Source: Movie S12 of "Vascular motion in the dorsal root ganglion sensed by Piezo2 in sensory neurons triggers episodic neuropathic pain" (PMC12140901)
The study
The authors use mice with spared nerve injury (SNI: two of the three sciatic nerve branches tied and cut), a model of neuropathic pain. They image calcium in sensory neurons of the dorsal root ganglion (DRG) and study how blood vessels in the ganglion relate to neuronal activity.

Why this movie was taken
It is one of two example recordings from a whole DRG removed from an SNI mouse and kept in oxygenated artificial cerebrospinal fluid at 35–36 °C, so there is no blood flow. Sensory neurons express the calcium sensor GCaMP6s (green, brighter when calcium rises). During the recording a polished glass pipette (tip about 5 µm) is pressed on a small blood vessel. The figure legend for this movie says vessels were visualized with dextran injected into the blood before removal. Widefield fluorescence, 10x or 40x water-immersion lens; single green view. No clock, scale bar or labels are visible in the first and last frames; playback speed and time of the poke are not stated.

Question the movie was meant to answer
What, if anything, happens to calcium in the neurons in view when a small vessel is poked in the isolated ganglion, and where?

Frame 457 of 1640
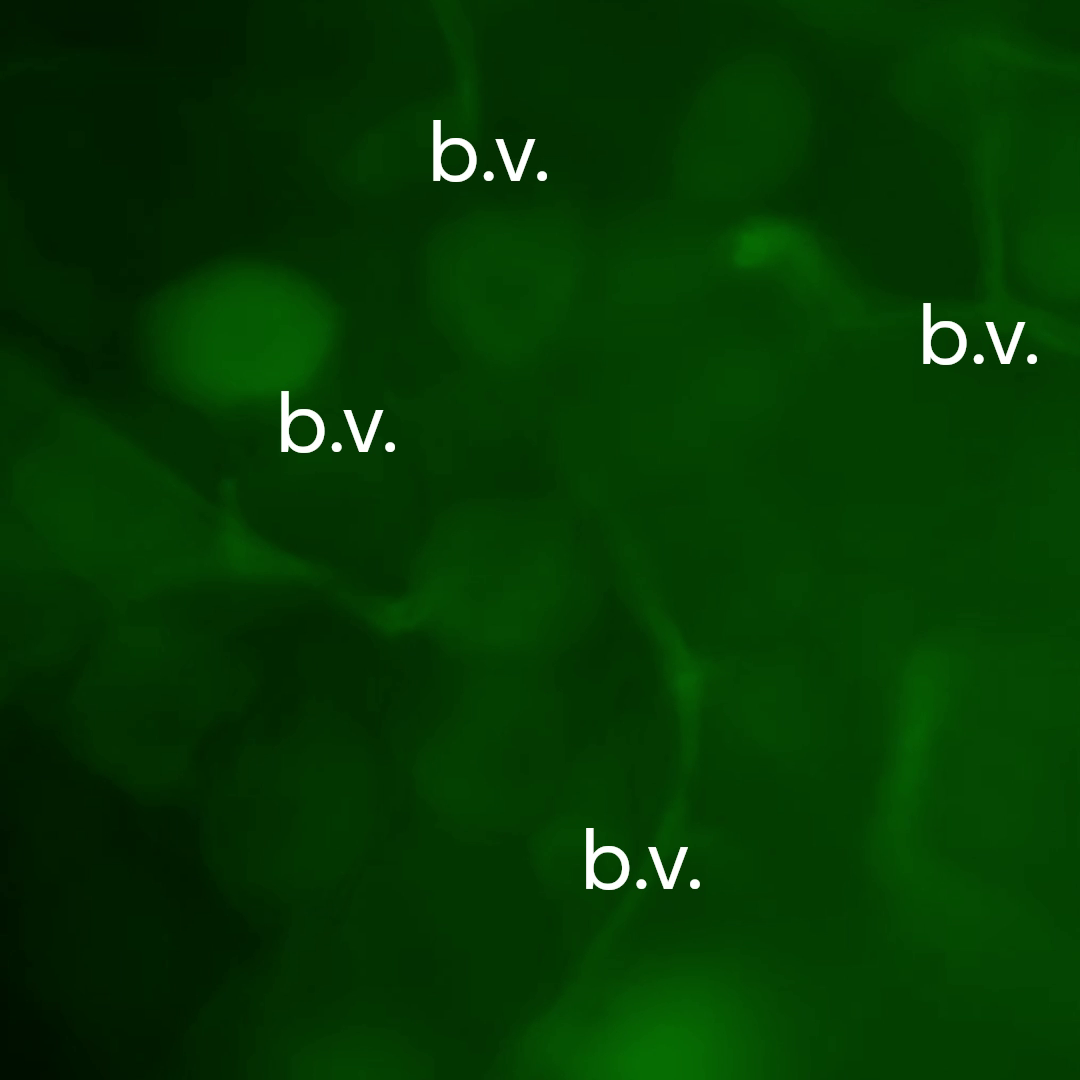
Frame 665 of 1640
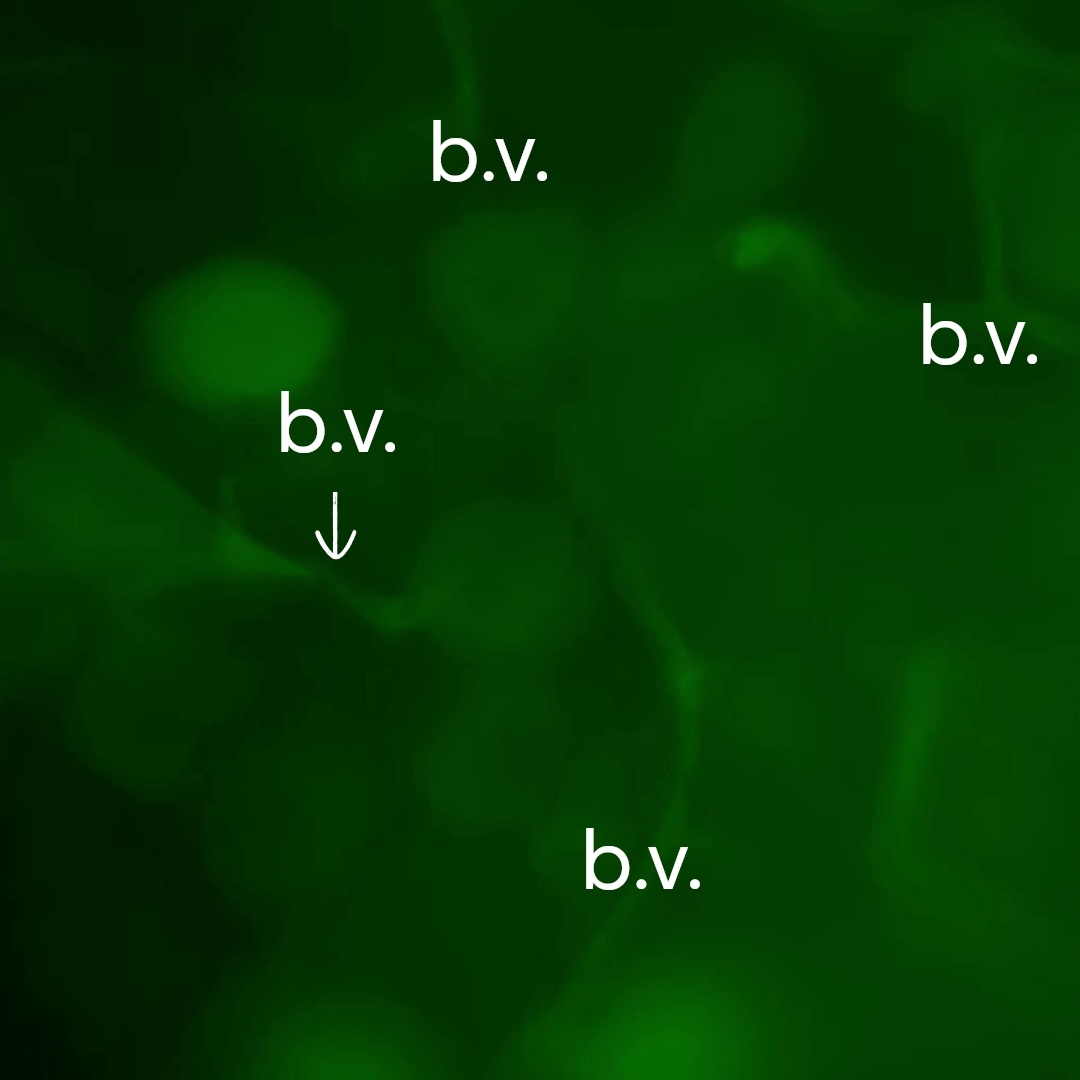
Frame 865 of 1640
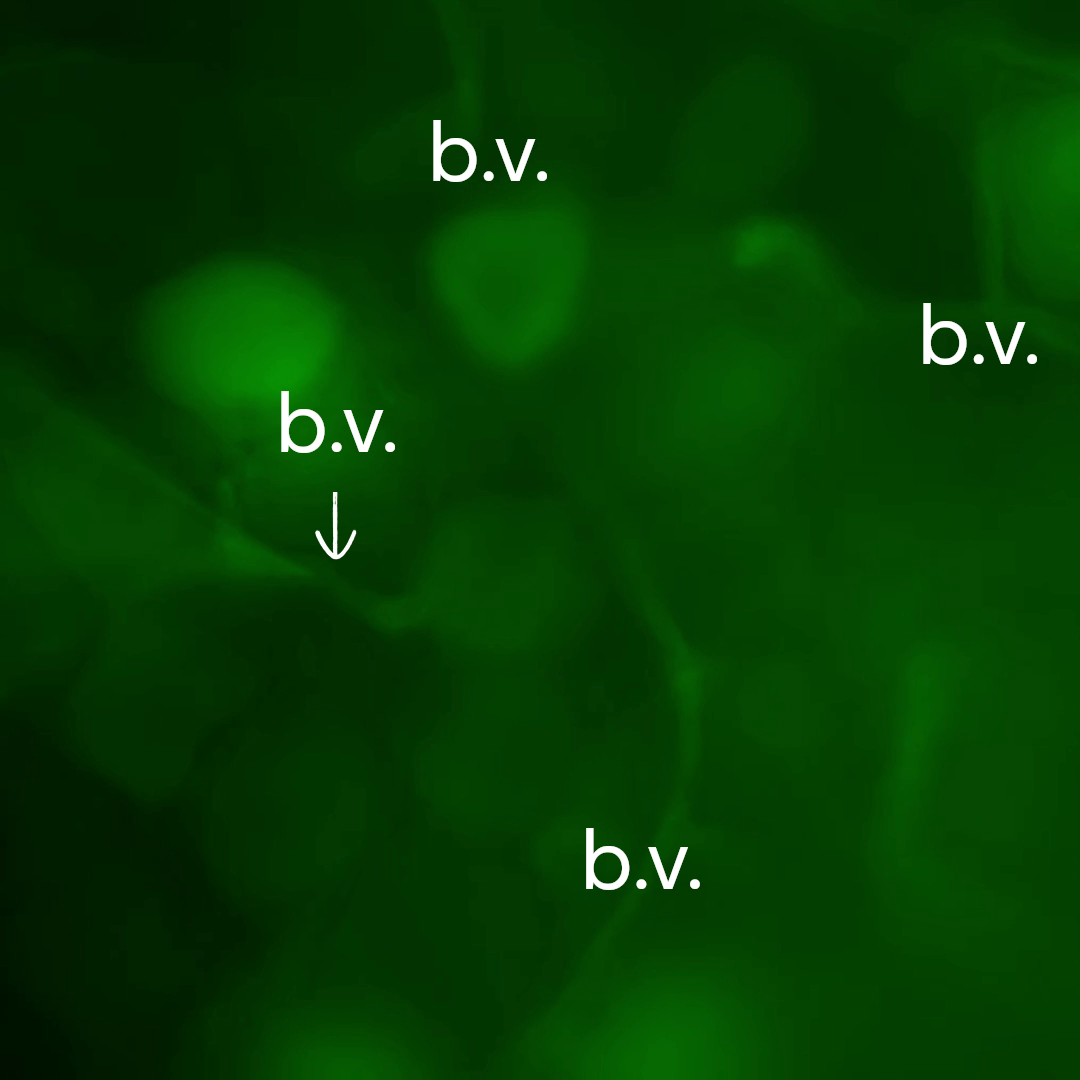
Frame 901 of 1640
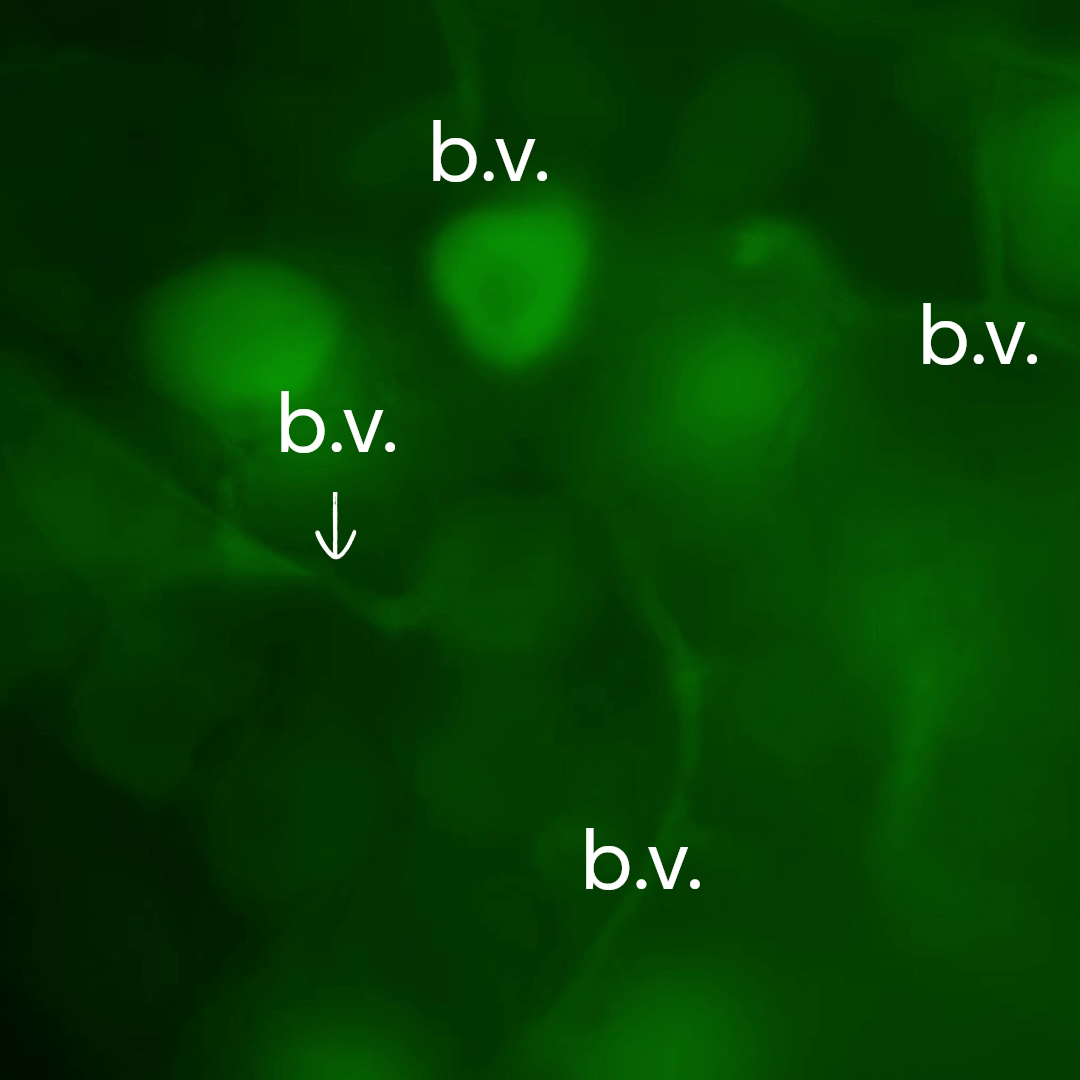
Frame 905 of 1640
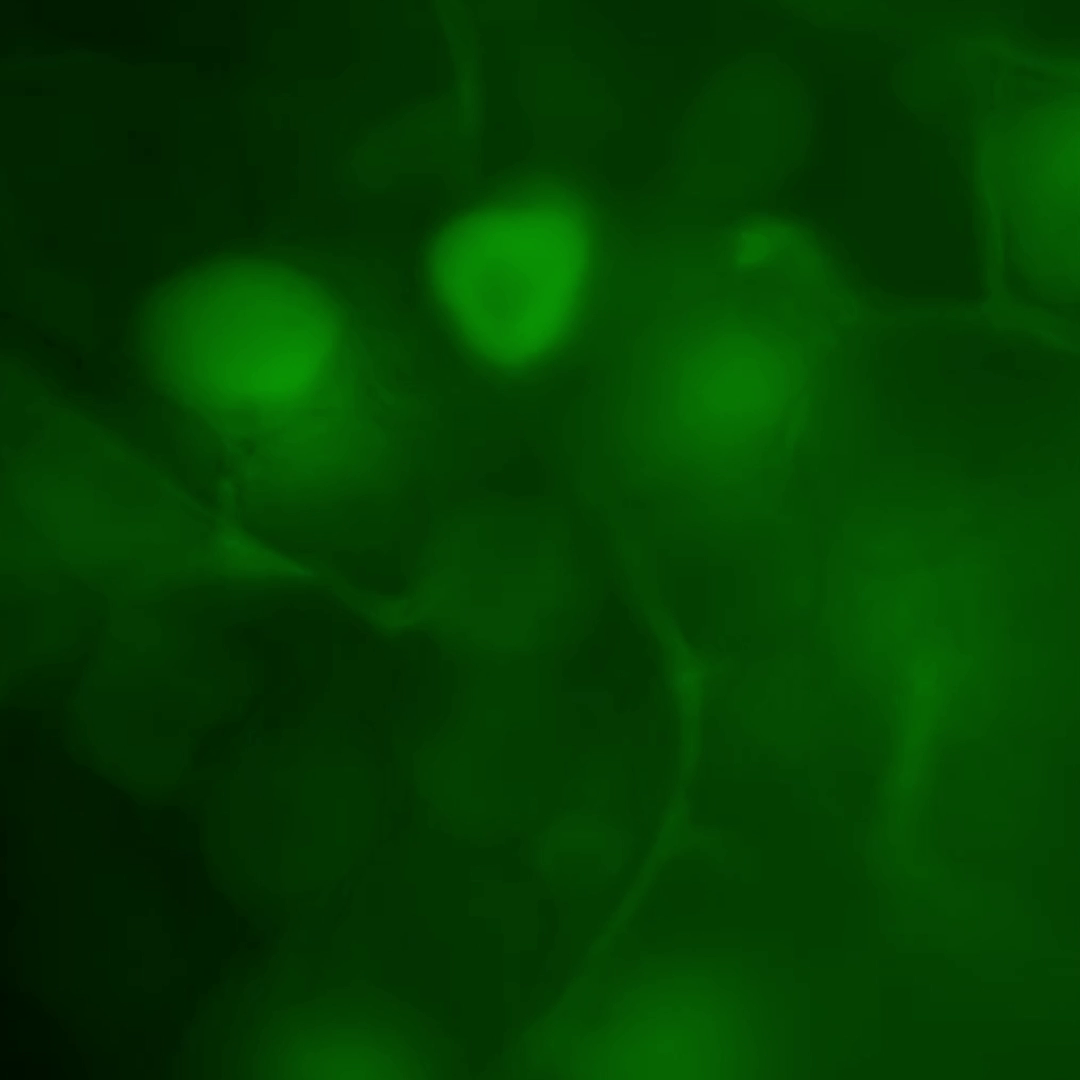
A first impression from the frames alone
Scattered neurons, several beside unpoked vessels, are recruited during and after the labelled vessel push, out of distance order. Seen: before the push most somata are dim. During it one edge soma rises. After the vessel reappears, the large contact neuron lights up (about 700), then a soma beside a distant vessel, the bright neuron, and finally the triangular soma with a deeper neuron and a farther glow (about 850-905). The vessels hold their focus through these rises. Established: neurons in injured DRG can fire spontaneously, and activated satellite glia can release ATP. Inference: the order does not fit one mediator diffusing outward from the tip. Conduction along endothelium or pericytes, glial relay, or parallel strain from the push would allow a patchy order. Chance spontaneous firing is not excluded.

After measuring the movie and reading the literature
Scattered neurons light up after vessel poke
In one isolated, nerve-injured ganglion, eight scattered nerve-cell signals rose one after another during (1 of 8) or after (7 of 8) a press on a small vessel, not simply nearest first, but with no unpressed comparison the movie cannot show that the press caused them or how they are linked.

Missing first: there is no unpressed recording of this ganglion, no clock and no three-dimensional vessel map. Whether the press causes the rises, and whether they follow vessels, is therefore untested.

The movie shows an isolated ganglion from a nerve-injured mouse. A glass tip presses a small dextran-filled vessel from about frame 484 to 624. Eight soma signals rise in frames 484-905; 1 of 8 begins during the press and 7 of 8 after it. They are soma-shaped and the right-hand vessel keeps its sharpness. One identity was wrong: the rise at the bright neuron peaks at its lower-right rim and spills outside, most likely a deeper cell.

Order does not track distance from the tip (rho 0.04 to 0.21, n=8, not significant). A cell 822 px away precedes rises at 195 and 338 px. That disfavours even spread to equally sensitive cells; eight cells cannot exclude a moderate trend. The last four rises run in neighbour order, a pattern found after looking.

Cells beside 'unpoked' vessels were not undisturbed. In 3 of 3 usable label-free patches the vessel shifted during the press, by about 1 to 3 px, and went back by 640-670. Since 7 of 8 rises start later, direct strain alone does not explain them.

Evidence against a press effect: the contact soma rises slightly near 410, two somata rise near 1122 and 1149 without a press, and crude automatic counts show no rate increase, though labels and focusing inflate them.

The scattered order repeated in 0 of 1 testable movie. In S8, in vivo, recruitment is staggered but near-to-far from its first active cell (rho 0.66 to 0.89, n=26-33); a first pass including edge drift gave the opposite sign (rho -0.34). S11 was not testable. S9 and S10 were only viewed as stills; no cluster was seen.

The source paper, the nearest I opened, shows four of these somata in Fig 5H and staggered traces in Fig 5D, and says clusters can be remote. Supplement text was read; the Fig S5 image was not opened. What is left as new is small: order against distance, and vessel shift away from the tip. Cross-excitation in sensory ganglia is an old idea (PMC4549732, abstract only).

My judgement (inference): poke-associated staggered cluster 50%, spontaneous activity 30%, local relay 15%, vessel conduction 5%.

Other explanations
1. Spontaneous or preparation-driven activity: 30%. For: rises near 410, 1122 and 1149 outside the press; long plateaus in triangle and bright-soma signals; upward background drift; automatic counts show no rate increase (inflated by labels and focus). Against: by curated traces few rises before the press, eight after. Deciding test, unpressed recordings of the same ganglion, is not available.

2. Local relay between cells (glia, ATP, gap junctions): 15%. For: 4 of 8 rises form a contiguous late sequence (chosen after looking, blur may add to it); S8 spreads near-to-far in 1 of 1 measured movie. Against: the S12 field as a whole does not (rho -0.43, n=6); no glial signal, no blocker.

3. Conduction along vessels: 5%. For: some cells lie beside vessels. Path length against latency could not be tested because vessels leave focus and view.

4. One mediator spreading evenly from the tip to equally sensitive cells: disfavoured. The right-edge soma (822 px) precedes rises at 195 and 338 px; the bottom soma (501 px) leads all 8. Unequal thresholds or depth could break the order, and n=8 cannot exclude a moderate distance trend.

5. Focus, splice or display artefact: rejected for the main rises (soma-shaped differences; stable vessel sharpness), but the 'bright neuron' was misidentified.

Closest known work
Nearest opened: PMC12140901 (source paper). Same: this event, remote clusters, staggered onsets. What is left: onset order against distance, field-wide vessel shift, and near-to-far order in S8.
PMC9330736 (opened, keyword passages): BzATP activates satellite glia and raises DRG excitability in vivo; carbenoxolone reduces the number of neurons activated by peripheral stimulation. Same: intraganglionic signalling. Differs: drug, no vessel press, no spread map in the passages read.
PMC4549732 (not opened; abstract opening): chemically mediated cross-excitation in sensory ganglia, increased in chronic pain. Differs: no vessel stimulus stated.
PMC11024818 (not opened; abstract opening): time-locked satellite-glia signals in painful states. Differs: no vessel stimulus stated.

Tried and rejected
First regions of interest were offset by the thumbnail header; redone (a check region traces discarded, a check used). 5-SD onsets in a check fired on labels and drift at 484; half-rise times in hand-set windows used instead. Automatic per-epoch counts go against a rate increase but are inflated by labels, pipette and focusing, so they are reported and not used as a test. Shift tracking failed in patches hidden by labels or the pipette (correlation near 0); the long vessel's middle patch did not return (-1.1,-1.6 px at 640-670; -2.0 px in y at 845-900, correlation about 0.6, label inside) and is reported but not relied on. S8: the first pass, with all 42 points and an origin at the ganglion edge, gave the opposite sign (rho -0.34, p 0.03); its first three points were judged edge drift and the cluster region was then selected by eye, giving rho 0.66-0.89 over 12 settings. That selection followed the first look; dim edge cells could also bias half-rise times. S11 not used for order.

